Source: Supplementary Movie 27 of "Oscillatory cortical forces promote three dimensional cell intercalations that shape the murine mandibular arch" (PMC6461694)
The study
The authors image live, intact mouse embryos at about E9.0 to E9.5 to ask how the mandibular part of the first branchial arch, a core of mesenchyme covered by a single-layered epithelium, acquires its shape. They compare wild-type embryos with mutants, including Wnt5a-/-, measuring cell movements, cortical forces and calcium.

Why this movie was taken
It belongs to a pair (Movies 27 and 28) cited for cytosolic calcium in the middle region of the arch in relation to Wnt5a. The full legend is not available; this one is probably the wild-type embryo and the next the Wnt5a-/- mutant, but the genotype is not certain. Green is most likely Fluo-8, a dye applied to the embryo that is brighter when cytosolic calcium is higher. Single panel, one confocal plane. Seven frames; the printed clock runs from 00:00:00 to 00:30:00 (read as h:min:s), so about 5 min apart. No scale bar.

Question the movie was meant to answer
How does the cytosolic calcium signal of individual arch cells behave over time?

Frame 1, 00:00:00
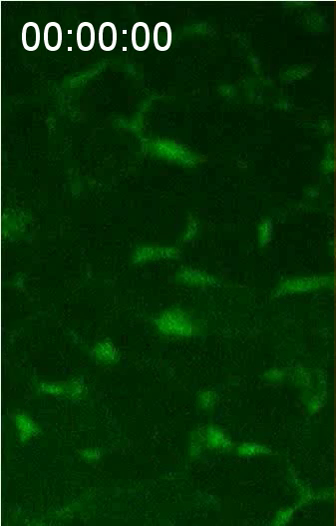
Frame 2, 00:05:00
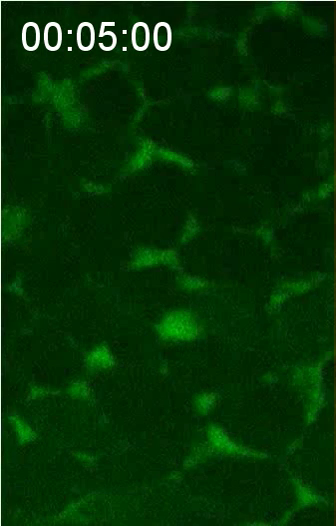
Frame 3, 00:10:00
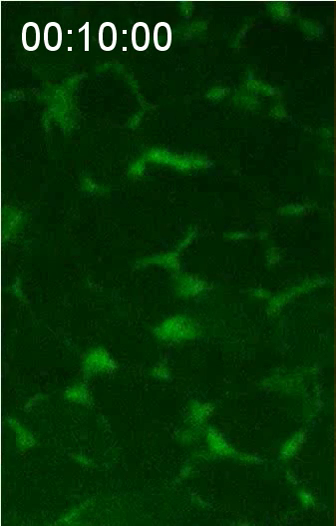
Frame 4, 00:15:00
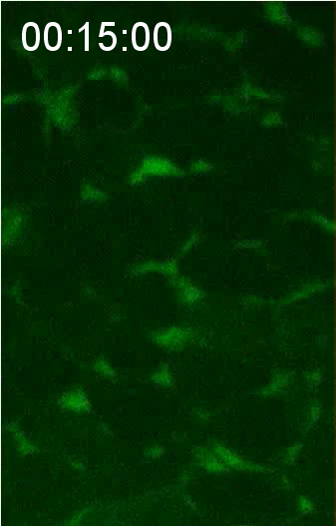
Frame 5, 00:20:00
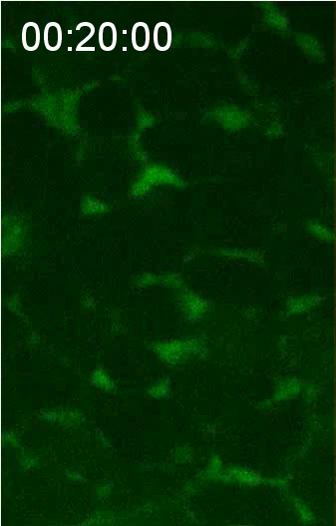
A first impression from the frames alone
Fluo-8 may mark the angular spaces or thin partners between rounded, unlabelled cells, not typical arch cells. Many bright profiles have concave sides, taper to points and sit where rounded dark areas meet. Thin bright arcs join them and partly outline dark spaces larger than most bright bodies. Several outlines move with the tissue for 15-30 min. In closely packed mesenchyme, the dark areas would be expected to be cells. The label could then be dye-filled interstitial fluid, thin cytoplasm of a minority cell type, or endothelium around lumens. This goes beyond a caveat: profile brightness would then report gap geometry or one subpopulation, and a Wnt5a comparison built on it would measure packing as much as calcium.

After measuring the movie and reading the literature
Calcium dye may outline cells, not fill them
In live mouse jaw-arch tissue, a dye used to read calcium inside cells shows up as small patches and thin strips, some of them partly ringing rounded dark areas, and these images alone cannot tell whether it lies inside thin cell parts or in the spaces between cells.

The tests that would settle this cannot be run on these files: no extracellular dye, membrane, nuclei or z-stack accompanies the Fluo-8 movies. Where the label sits is therefore untested. The one mechanism test I could run went against the reader's stronger claim.

The arch is described by its authors as confluent, so a dye filling cytosol might be expected to light much of the field. In Movie 27 (WT) only 9.5-12.1% is bright. Patches taper, some are Y-shaped, and thin arcs join them. None of 224 profile-frames is wider than 42.4 px, while dark areas have median diameters of 66-77 px. One hand-chosen ring keeps its dark centre through frames 2-7. But strongly concave profiles are a minority (21-45%), corner placement was judged by eye, and large dark areas follow partly from sparse label. I call the observation partly confirmed.

It repeats clearly in 1 of 2 other Fluo-8 movies: Movie 28 shows closed rings, and one was followed for frames 3-7. Movie 31 shows it weakly. The single X-rhod-1 movie opened is granular and fuller. Coverage separates it from Movies 27 and 28, but not from the noisy Movie 31.

Two readings are close. Interstitial gaps holding dye (about 40%) fit the smooth, thin label and loading in serum, which can cleave such dyes outside cells (established knowledge). Thin cytoplasm around unlabelled nuclei (about 33%) fits the printed scale, on which dark areas are about 4-7 um, at or below nuclear size. A labelled minority of cells is third.

Does brightness report gap width? A threshold mask said yes (rho 0.73), but that mask grows with brightness. With an amplitude-independent width the correlation falls to 0.17, 0.15 and -0.10 in three movies. In-plane gap width does not explain the brightness changes; movement in depth was not tested.

Fig. 6e prints these frames, and its inset draws the measured cell as an ellipse around a dark oval, with bright patches on and outside the line. Such positions are plotted as cytosolic calcium. No independent cell outline is described for Fluo-8, unlike X-rhod-1. Supplementary Fig. 7 was read as text only. Shadow imaging and interstitial gaps are known. What remains is a question about one panel, without any claim on genotype and without bearing on the vinculin, X-rhod-1 or tracking data.

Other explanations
1. Thin cytoplasm of ordinary cells around unlabelled nuclei (about 33%). For: dark areas of about 6-7 um in Movie 27 and 4.4-5.3 um in Movie 28 are at or below nuclei of about 8-10 um in Movie 26 (by eye against axes); X-rhod also shows dark nucleus-like holes; the authors report nuclear signal in necrotic embryos. Against: low coverage and unlabelled stretches between dark areas; small calcium dyes usually enter nuclei (established knowledge). Rests on one low-resolution scale bar.
2. Thin processes of a labelled minority of cells (about 18%). For: sparse label, spiky upper-left body, uneven AM loading between cell types is known in brain. Against: closed rings in Movie 28; no profile of nuclear width.
3. Endothelium around lumens (about 3%). For: ring-like outlines. Against: many similar dark units in Movie 28 rather than branching tubes (by eye).
4. Chance arrangement of sparse spots, focus or compression (about 6%). For: no spatial null was run; Movie 31 gives similar dark diameters. Against: the rings followed persist 20-25 min in two movies.

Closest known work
Nearest: PMC6461694 (opened, source): same images and ring-shaped sampling, read as cytosolic calcium. What is left as new is only the question whether that rim is cytosol. PMC10570379 (opened): extracellular dye shows brain cells as dark shadows; similar look, but there the dye is known to be outside cells. PMC12448319 (opened): interstitial gaps alternate with contacts in Xenopus gastrula; similar geometry, no calcium dye. PMC11727817 (opened): Fluo-4 AM loads brain cell types unevenly; supports the minority-cell rival. Not opened: PMC8341626 (negative-contrast imaging, search 37), PMC10556026 (interstitial calcium sensors, search 32). Three searches (32-34) and one more (37) returned no report of an AM calcium dye marking gaps in arch mesenchyme.

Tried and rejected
Brightness follows gap width over time: rho 0.73 (Movie 27), 0.76 (28), 0.72 (31) with a threshold mask; rejected because half-max width gives 0.17, 0.15, -0.10. Area changes: -0.14, -0.05, -0.30, also against. Coverage as proof of location: weakened by Movie 31 (19-24%). Dark interior below field: true for the Movie 27 ring, but the Movie 28 ring interior about equals its field median (35 against 36). Solidity as proof of concavity: most profiles are not below 0.85. Rim maximum against fixed-angle variation: dropped as an unfair comparison. Movie 5 as a size reference: its bar appears to read 50 um and would make cells implausibly large.

